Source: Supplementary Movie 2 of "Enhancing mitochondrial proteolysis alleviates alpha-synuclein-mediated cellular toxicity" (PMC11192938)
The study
The authors express human alpha-synuclein, a protein linked to Parkinson's disease, in budding yeast and other models, and use a split-GFP reporter to ask whether it enters mitochondria and what happens to it there.

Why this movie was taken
It is the untreated recording, to be compared with cells given CCCP, a drug used here to block import into mitochondria. Log-phase live yeast make alpha-synuclein tagged with one GFP strand (GFP11) from a constitutive promoter; the rest of GFP (GFP1-10) is fused to the mitochondrial matrix protein Grx5. Green is designed to appear only where the two parts meet in the matrix. Red is the mitochondrial outer membrane, labelled with Tom70-mCherry according to the movie legend. Single panel, nine frames, one every 5 min for 40 min. No clock or scale bar is visible in the frames supplied. The paper's movie file names were once corrected; this file is labelled movie 2.

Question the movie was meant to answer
In untreated cells, does the green signal change in amount or position relative to the mitochondria over 40 min, and if so how?

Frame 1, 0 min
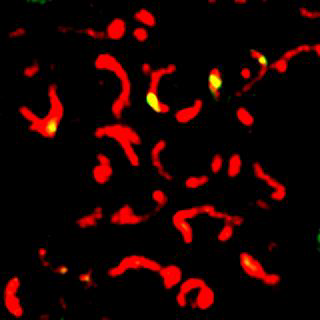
These yeast make human alpha-synuclein in the cytosol, and the reporter asks whether it crosses both mitochondrial membranes. Grx5 carries GFP1-10 into the matrix, so GFP should assemble only where GFP11-tagged alpha-synuclein arrives; Tom70-mCherry marks the outer membrane. Import into the matrix normally runs through the TOM and TIM23 complexes and needs the inner-membrane potential, which CCCP collapses. In other systems reassembled GFP is very stable and matures slowly, so the signal probably records accumulated import minus turnover, not the instantaneous import rate.

At the start, the mitochondria form curved and branched tubules, a ring-like loop and shorter rounded pieces, some of which may be tubules leaving the focal plane. Some alpha-synuclein has apparently already reached the matrix: four strong GFP foci and several faint ones coincide with Tom70, one at the bend of a branched mitochondrion and another nearly filling a short one. Most mitochondria show no detectable GFP, though the strong Tom70 display could hide weak signal. Because a soluble matrix protein should spread along a tubule, such confined foci suggest that the complex is clustered or held locally, possibly as aggregates. Two GFP patches at the field's edge lack visible Tom70, so their location is unresolved. This is the baseline; one frame cannot show ongoing import.

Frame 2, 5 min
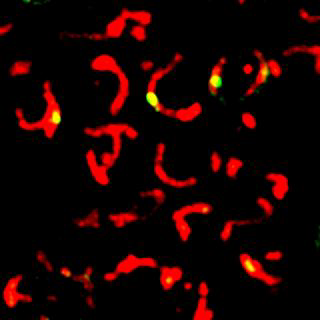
The alpha-synuclein–Grx5 complexes stay with their mitochondria while the network reshapes around them, as expected if the clusters are held inside the organelle. They are not fixed within it, though: as the leftmost branched mitochondrion bends and extends its arms, its GFP focus shifts from the fork to nearly one focus-width up the upright arm. Either the cluster slid along the tubule or the branch point moved past it. Another strong focus keeps its place on a tubule that now appears continuous with a formerly separate neighbour. Yeast mitochondria do fuse and divide within minutes, but a linking segment entering the focal plane would look the same. GFP does not visibly spread into the joined portion, which favours local retention over a freely diffusing matrix pool.

The amount changes unevenly. Weak GFP spots strengthen or appear in several mitochondria, including a rounded one and a tubule tip, and the lower-right focus nearly doubles, whereas one formerly compact strong focus becomes dimmer at its peak and more drawn out along its tubule with little change in its total. New import, cluster rearrangement or focal shifts could each contribute; after one interval, no overall trend is established.

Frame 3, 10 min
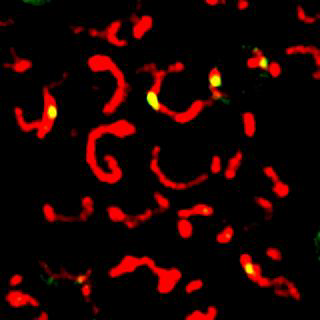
The strongest alpha-synuclein–Grx5 clusters persist while the mitochondria around them are remodelled, but they do not all keep the same place in the network. The central focus stays at its bend, whereas the leftmost focus now lies about one and a half focus-widths up the upright arm from its fork, further than at 5 min. A branched, GFP-negative mitochondrion becomes a single hooked tubule, separate pieces gain thin connections, and a bent tubule appears to split in two. Fusion, fission and cytoskeleton-based movement could do this in 5 min, though so could segments crossing the focal plane. The large foci remain compact and do not spread along the tubules, even the one that travels, which strengthens the case for cohesive clusters.

The focus that had dimmed and lengthened is compact and bright again, so its earlier change was probably reorientation or focus rather than lost complex. Weak spots go both ways: one strengthens on a thin branched tubule, while the rounded mitochondrion's spot disappears as a neighbouring tubule joins it. Dispersal or a focal shift could explain that loss. Total GFP shows no clear trend, and faint patches off Tom70 remain unassigned.

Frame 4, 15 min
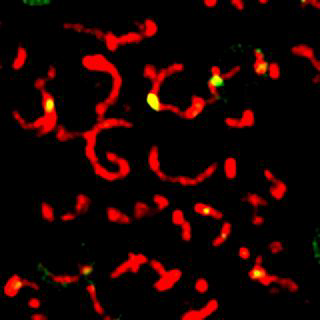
Alpha-synuclein–Grx5 complexes now become detectable at more sites, while the established clusters stay compact. The central mitochondrion keeps its large focus at the bend, almost unchanged, and two weak spots appear in the thick arm beyond it, where none was visible before. Weak spots also sharpen in a short tubule, its neighbour and a rounded mitochondrion. Continued import feeding local clusters would explain this, but so would complexes gathering from a pool too dilute to see, or rotating into focus. Not every site gains: the strong foci on two other mitochondria look dimmer, so a general rise in matrix signal is suggested but not established. The leftmost focus lies nearly two focus-widths up its arm from the fork, the furthest so far, so a cluster can change place within a mitochondrion without dispersing.

The network keeps remodelling. The long curved tubule now meets the hooked one, which shows a new side branch, while two chains lose their thin links; fusion and fission fit, as does movement through focus. GFP away from Tom70 also rises, in thin strands at the lower left and in the two edge patches, so part of the gain this interval is not in visible mitochondria. One strong focus extends beyond the Tom70 outline, perhaps because its mitochondrion moved between channel exposures, so this is not evidence of export.

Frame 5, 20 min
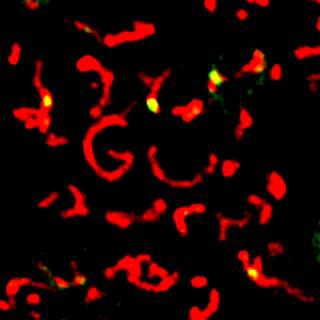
The alpha-synuclein–Grx5 clusters stay compact and segregate unequally as the mitochondria divide or move out of focus. The central mitochondrion loses its link to its thick arm: the large focus stays with the fork and the weak spots stay in the now separate arm, as expected if complexes are held locally and not shared through the matrix. The leftmost focus remains well up its arm, away from the fork. Elsewhere the curved tubule separates from the hooked one, while two clumps join into a looped network, probably through a mix of fission and fusion.

The rise suggested at 15 min does not hold up as a general trend. New weak spots appear in a thin tubule and below the strong focus of the leftmost branched mitochondrion, but others fade, including those in two short tubules, one of which now seems joined to its neighbour. Loss, dispersal or focal shift could explain this.

The faint GFP beside the two strong upper-right foci becomes clearer as curved strands that do not lie on Tom70. Tom70 now appears within the fading top-edge patch but not in the right-edge one. A mitochondrion near such a patch does not show that its GFP is in the matrix; GFP at the cell edge or in cytosol would also fit.

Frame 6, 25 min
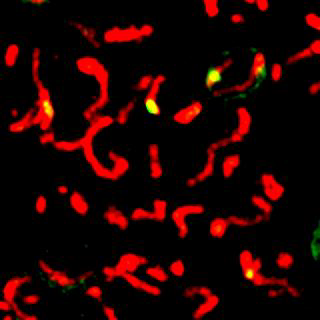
The mitochondria remodel extensively, yet the main alpha-synuclein–Grx5 clusters stay with them. The central fork loses its link to one arm, but its focus stays at the base, and the separated thick arm keeps its weak spot. The leftmost focus stretches along its tubule to more than twice as long as wide and moves back toward the fork, so it may be sliding along the arm. The hooked and curved tubules reconnect and gain a side branch, the U-shaped tubule breaks, with one part meeting a neighbour, and the looped network opens. These reversals fit repeated fusion and fission, or segments crossing the focal plane.

GFP on mitochondria still shows no common direction. A rounded mitochondrion gains a weak spot, the lower-right branched one has a smaller focus, and several weak spots along the lower-left tubule fade. In the thin upper-left tubule, GFP and Tom70 dim together, which points to focus rather than loss of complex.

Away from Tom70, GFP rises. Strands around the upper-right mitochondria now trace much of a cell-sized circle, and the right-edge patch, more than three times brighter, has a curved, hollow shape without Tom70. Both look like cell outlines, so GFP has probably assembled at the cell periphery or in the peripheral cytosol there; in other yeast work human alpha-synuclein localizes to the plasma membrane [PMC12514572]. Out-of-focus mitochondria along the cortex remain possible.

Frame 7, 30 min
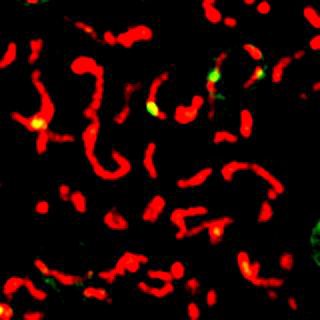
The mitochondria exchange segments, and the alpha-synuclein–Grx5 clusters stay compact but not fixed within them. The curved tubule's side branch appears to detach and join the leftmost branched mitochondrion, whose elongated focus is now round and back at the fork where its arms and the new branch meet. It has therefore travelled up the arm and returned since the start without breaking up, unless the fork itself slid past it. The rounded mitochondrion loses one thin link and gains another to the bent tubule, yet its strengthening spot stays local, as expected of a cluster rather than a freely mixing pool. The upper-right tubule separates into two, with GFP in both parts but stronger in one.

Amounts still diverge: the lower-right focus becomes dimmer and stretched along its arm, a change that reversed at another focus earlier, so it need not mean loss. A bright spot appears at the lower-left edge, possibly moving into view. GFP and Tom70 recover together in the thin upper-left tubule, supporting a focal shift at 25 min.

The other strong upper-right focus keeps its GFP while Tom70 beneath it falls by nearly half, and now sits at a gap or thin stretch of its tubule. A fission site, movement between exposures or a focal shift could produce this. The right-edge patch still lacks Tom70.

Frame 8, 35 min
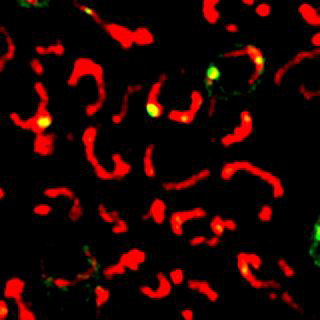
The alpha-synuclein–Grx5 complexes become detectable at more sites, while the largest clusters stay compact. The thick arm that separated from the central mitochondrion opens into a bent tubule, and its weak, smeared GFP gathers into one sharp spot. Spots sharpen in a mitochondrion newly joined to its neighbour and in another bent tubule, and a thin upper-left tubule gains a bright one. That other bent tubule loses its link to the rounded mitochondrion, whose own spot remains, so its gain need not be shared matrix content. Continued import, local condensation or better focus could explain these gains; the similar rise at 15 min did not last.

Remodelling continues: the long tubule breaks from its hook, the leftmost mitochondrion loses its side branch but keeps its focus, and the two upper-right pieces become one tubule with a stronger focus. The lower-right focus is compact again but weaker than before, so it has not yet recovered.

Much of this interval's GFP gain lies outside visible mitochondria. The right-edge patch doubles, the top-edge patch brightens, and the strands around the upper-right mitochondria still trace much of a cell-sized circle, with its two strong foci on that line. This fits a GFP-bearing cell periphery with mitochondria lying along it. The strong focus with little Tom70 persists, and at the lower left some strands follow a dim Tom70 tubule while others do not.

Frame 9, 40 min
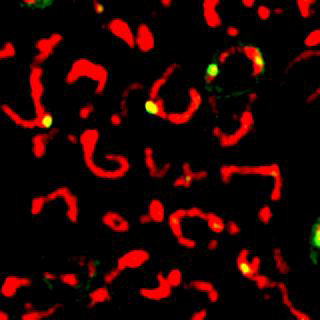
The alpha-synuclein–Grx5 clusters stay compact through another round of mitochondrial remodelling. The central mitochondrion rejoins the bent tubule beside it, yet its large focus stays at the junction without spreading, and the tubule's own sharp spot fades to a faint trace drawn out along it. Dispersal or a focal shift could explain that change. Another bent tubule links with the rounded mitochondrion, and both keep separate weak spots. The leftmost focus sits at the fork's edge as its arms lengthen and the clump below separates. Fusion and fission fit these changes, as does movement through focus.

Weak GFP again goes both ways: a spot appears in a thin tubule that now looks branched, the lower-right focus more than doubles, and the lower-left edge spot is lost. The right-edge patch, brighter again, now shows some Tom70, so a mitochondrion has probably come into view there; its outer part still looks like a cell rim. The cell-sized outline around the upper-right mitochondria persists.

Over 40 min, untreated cells retain their strong local clusters: the five largest together stay within about 10% of their starting signal, while weak sites fluctuate. GFP over the whole field rises by nearly half, but about three-quarters of that comes from the two edge patches and the upper-right outline. Stable complexes, or import balanced by turnover, could explain the steady clusters, so persistence alone does not show ongoing import.

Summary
These yeast make alpha-synuclein in the cytosol. GFP should assemble only where it meets Grx5 in the matrix, so the signal reports accumulated import minus turnover. At 0 min, strong GFP foci already sit on a few Tom70-labelled mitochondria, while most mitochondria show none. From 5 to 40 min the mitochondria bend, branch, join and separate, consistent with fusion, fission and movement, although segments crossing the focal plane could look similar. The large clusters persist, compact apart from brief stretching. The central focus drifts by less than its own length. The leftmost moves nearly two focus-widths up an arm from its fork by 15–20 min, stretches at 25 min and is back at the fork at 30 min. Clusters do not visibly spread when mitochondria appear to join (5, 10 and 40 min), and at 20 min the fork and its separated arm keep different GFP spots. Weak sites become more numerous at 15 and 35 min, but others fade. GFP away from Tom70 grows, outlining much of one upper-right cell from 25 min and brightening at the right edge.

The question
Largely answered for this field. The strong foci persist with the same mitochondria for 40 min and can move within or with them. Their combined GFP is steady: the five largest stay within about 10% of their starting total, although single foci change (the lower-right dims by 35 min and recovers at 40 min) and clipped display could hide changes in the brightest. Whole-field GFP rises by nearly half, but about three-quarters of this comes from the edge patches and the upper-right cell outline, not from the clusters. The upper-right focus loses about half of the Tom70 beneath it by 30–35 min, which could reflect focus, channel timing or real separation.

The CCCP movie gives the contrast: alpha-synuclein GFP falls to about 6% of its start, mostly within 15 min, while Tom70 persists. With CCCP, the Grx5 split-GFP movie keeps about three-quarters of its signal, so a general loss of GFP or matrix is unlikely. This supports continuing import balanced by turnover in untreated cells, although CCCP might also speed removal, and each condition is one field.

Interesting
First, clusters stay confined despite apparent fusion, while the Grx5 split-GFP reporter, seen in the CCCP recording, fills much more of its mitochondria. The alpha-synuclein complexes may therefore be aggregated or membrane-bound; confidence is moderate. Other yeast work finds that misfolded protein forms discrete deposits in the matrix, and models fission near them as promoting their clustering [PMC10703421]. FRAP of GFP beside a freely diffusing matrix marker, in 3D, would test mobility.

Second, the central focus stays nearly stationary while its arms move, whereas the leftmost travels. The central one may lie at a cortical anchor; in budding yeast Num1 tethers mitochondria to the mother-cell cortex [PMC5766657]. This is a guess, with low confidence. Imaging labelled Num1, and repeating the movie in num1Δ cells, would test it.

Third, GFP outside Tom70 follows cell-sized outlines. The induced-expression movie shows the same reporter around whole cells, and a faint rim in the CCCP movie outlasts the mitochondrial foci, so not all GFP here reports the matrix. Confidence is moderate. Human alpha-synuclein localizes to the yeast plasma membrane [PMC12514572], so unimported Grx5-GFP1-10 could meet it there or in the cytosol; autofluorescence of some cells or out-of-focus cortical mitochondria are alternatives. A plasma-membrane dye with simultaneous z-stacks, cells lacking GFP11, and a Grx5-GFP1-10 without its targeting sequence would separate these.

